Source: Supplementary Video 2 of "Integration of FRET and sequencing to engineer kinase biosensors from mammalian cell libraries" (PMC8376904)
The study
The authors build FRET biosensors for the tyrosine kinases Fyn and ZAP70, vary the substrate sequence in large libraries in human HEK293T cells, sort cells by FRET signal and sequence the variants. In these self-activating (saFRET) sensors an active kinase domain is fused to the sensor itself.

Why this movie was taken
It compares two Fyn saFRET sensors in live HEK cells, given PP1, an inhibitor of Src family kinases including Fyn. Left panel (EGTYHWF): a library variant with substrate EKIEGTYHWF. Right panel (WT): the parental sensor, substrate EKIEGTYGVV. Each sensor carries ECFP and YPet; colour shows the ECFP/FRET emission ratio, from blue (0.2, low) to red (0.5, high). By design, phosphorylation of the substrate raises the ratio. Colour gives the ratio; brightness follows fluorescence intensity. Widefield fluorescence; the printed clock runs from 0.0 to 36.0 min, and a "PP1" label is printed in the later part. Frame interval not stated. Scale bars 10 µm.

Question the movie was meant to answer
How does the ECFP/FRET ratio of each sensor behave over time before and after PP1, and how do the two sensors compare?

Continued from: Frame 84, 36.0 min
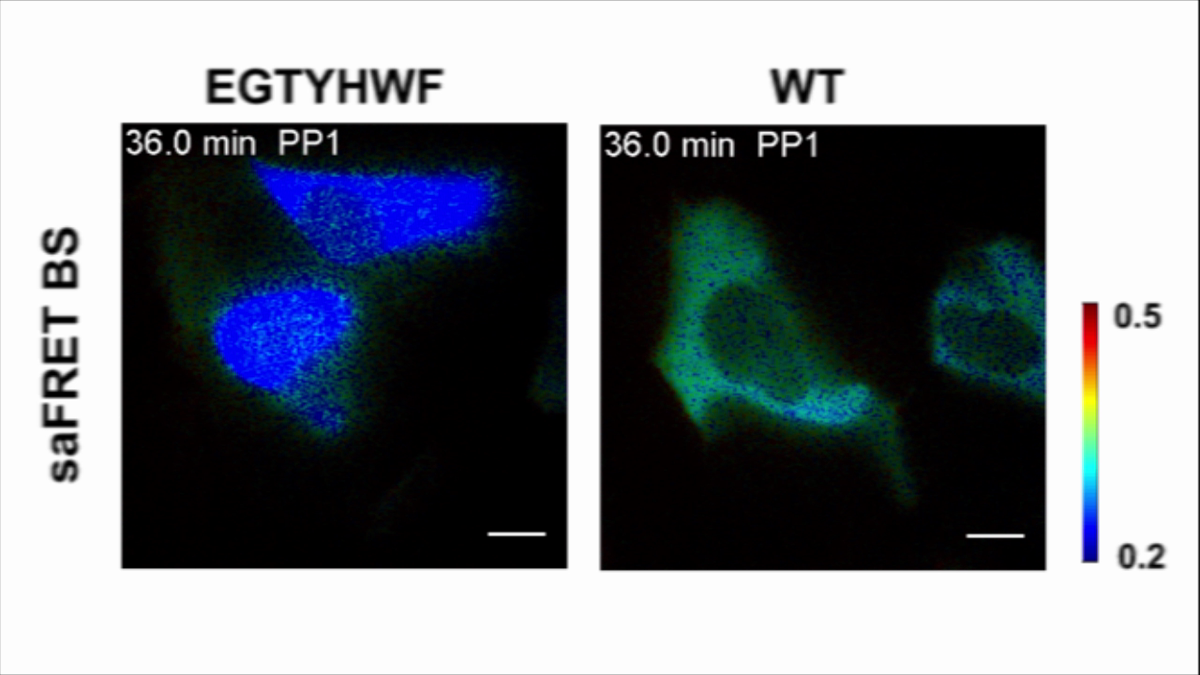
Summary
Each HEK cell expresses an active Fyn kinase domain fused to its own substrate, so the ECFP/FRET ratio reflects a contest between that kinase and cellular phosphatases. Both sensors held steady through 6.0 min, the EGTYHWF variant near 0.43–0.48 and WT near 0.38–0.40. The PP1 label appeared at 7.5 min, when the variant had already fallen to about 0.40. With Fyn blocked, phosphatases presumably removed phosphate that was no longer replaced. The variant reached about 0.36 at 9.0 min, level with WT, then crossed below it: 0.26–0.28 at 13.5 min and a floor near 0.24 from 19.5 to 36.0 min. WT started falling one time point later and fell less, to about 0.30 by 19.5 min, and ended near 0.30–0.32 after a small step at 34.5 min shared by both cells, probably an imaging offset. Neither sensor clearly recovered. The flat baseline was therefore a dynamic balance, which the variant's substrate held at a higher signal. Values are read from the display and are approximate, least certain at its two ends. In related sensors an SH2 domain binding the phosphotyrosine makes the shape change [PMC2517613]; this movie does not show that step.

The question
Before PP1, both ratios are stable and the variant's is higher (0.0–6.0 min). After PP1, both fall: the variant by about 0.2 within roughly 15 minutes, the main WT cell by about 0.06–0.08 and its neighbour by about 0.1. From its own start each settles with a time constant of about 3–4 minutes, so the sensors differ in size of response rather than speed. The 0.0, 9.0, 19.5 and 36.0 min frames show the high start, the crossing point and the separated floors. The movie clearly answers how these cells behave and which sensor has the larger inhibitor-sensitive range. It answers only partly how the sensors compare generally, because there are few cells, the two WT cells differ, and background raises the ratio in dim regions. The study's separate control movie helps: a kinase-dead Fyn sensor starts low and does not fall with PP1. This movie cannot say whether better phosphorylation, tighter SH2 binding or a larger shape change gives the advantage.

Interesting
The variant loses half its signal within about 3 minutes of the PP1 label, so bound phosphotyrosine is not locked away from phosphatases. SH2 release is probably not limiting, since single SH2 domains of ZAP70 unbind in about 0.1 s [PMC8892339]; inhibitor entry and dephosphorylation remain. Pervanadate added with PP1, and SH2 mutants of differing affinity, would test this.

WT settles above the variant. Its substrate may give a higher unphosphorylated ratio or keep a resistant phosphorylated fraction. Background contributes, because dim regions read higher in every panel, but the dimmer WT cell ends lower than the brighter one, so background is not the whole answer. In the control movie an active-kinase Fyn sensor also stays above the kinase-dead one after PP1, which would fit a residual phosphorylated fraction. Confidence is low; tyrosine-to-phenylalanine versions of both sensors, with background subtraction at matched expression, would test it.

The main WT cell loses its long upper process, but the retraction starts before PP1: its far part is already thinning by 4.5 min. Its upper end draws in until about 21 min, then advances about 7 µm by 36 min with PP1 still present, while its tail shortens, and the upper variant cell lengthens by about 11 µm after 15 min. PP1 therefore does not stop movement. Cells carrying the kinase-dead sensor in the control movie also contract after PP1, so loss of the sensor's own Fyn activity is not needed for contraction; PP1 acting on the cells' own kinases, or the addition itself, could cause it. Vehicle and inactive PP3, with a membrane marker, would tell.

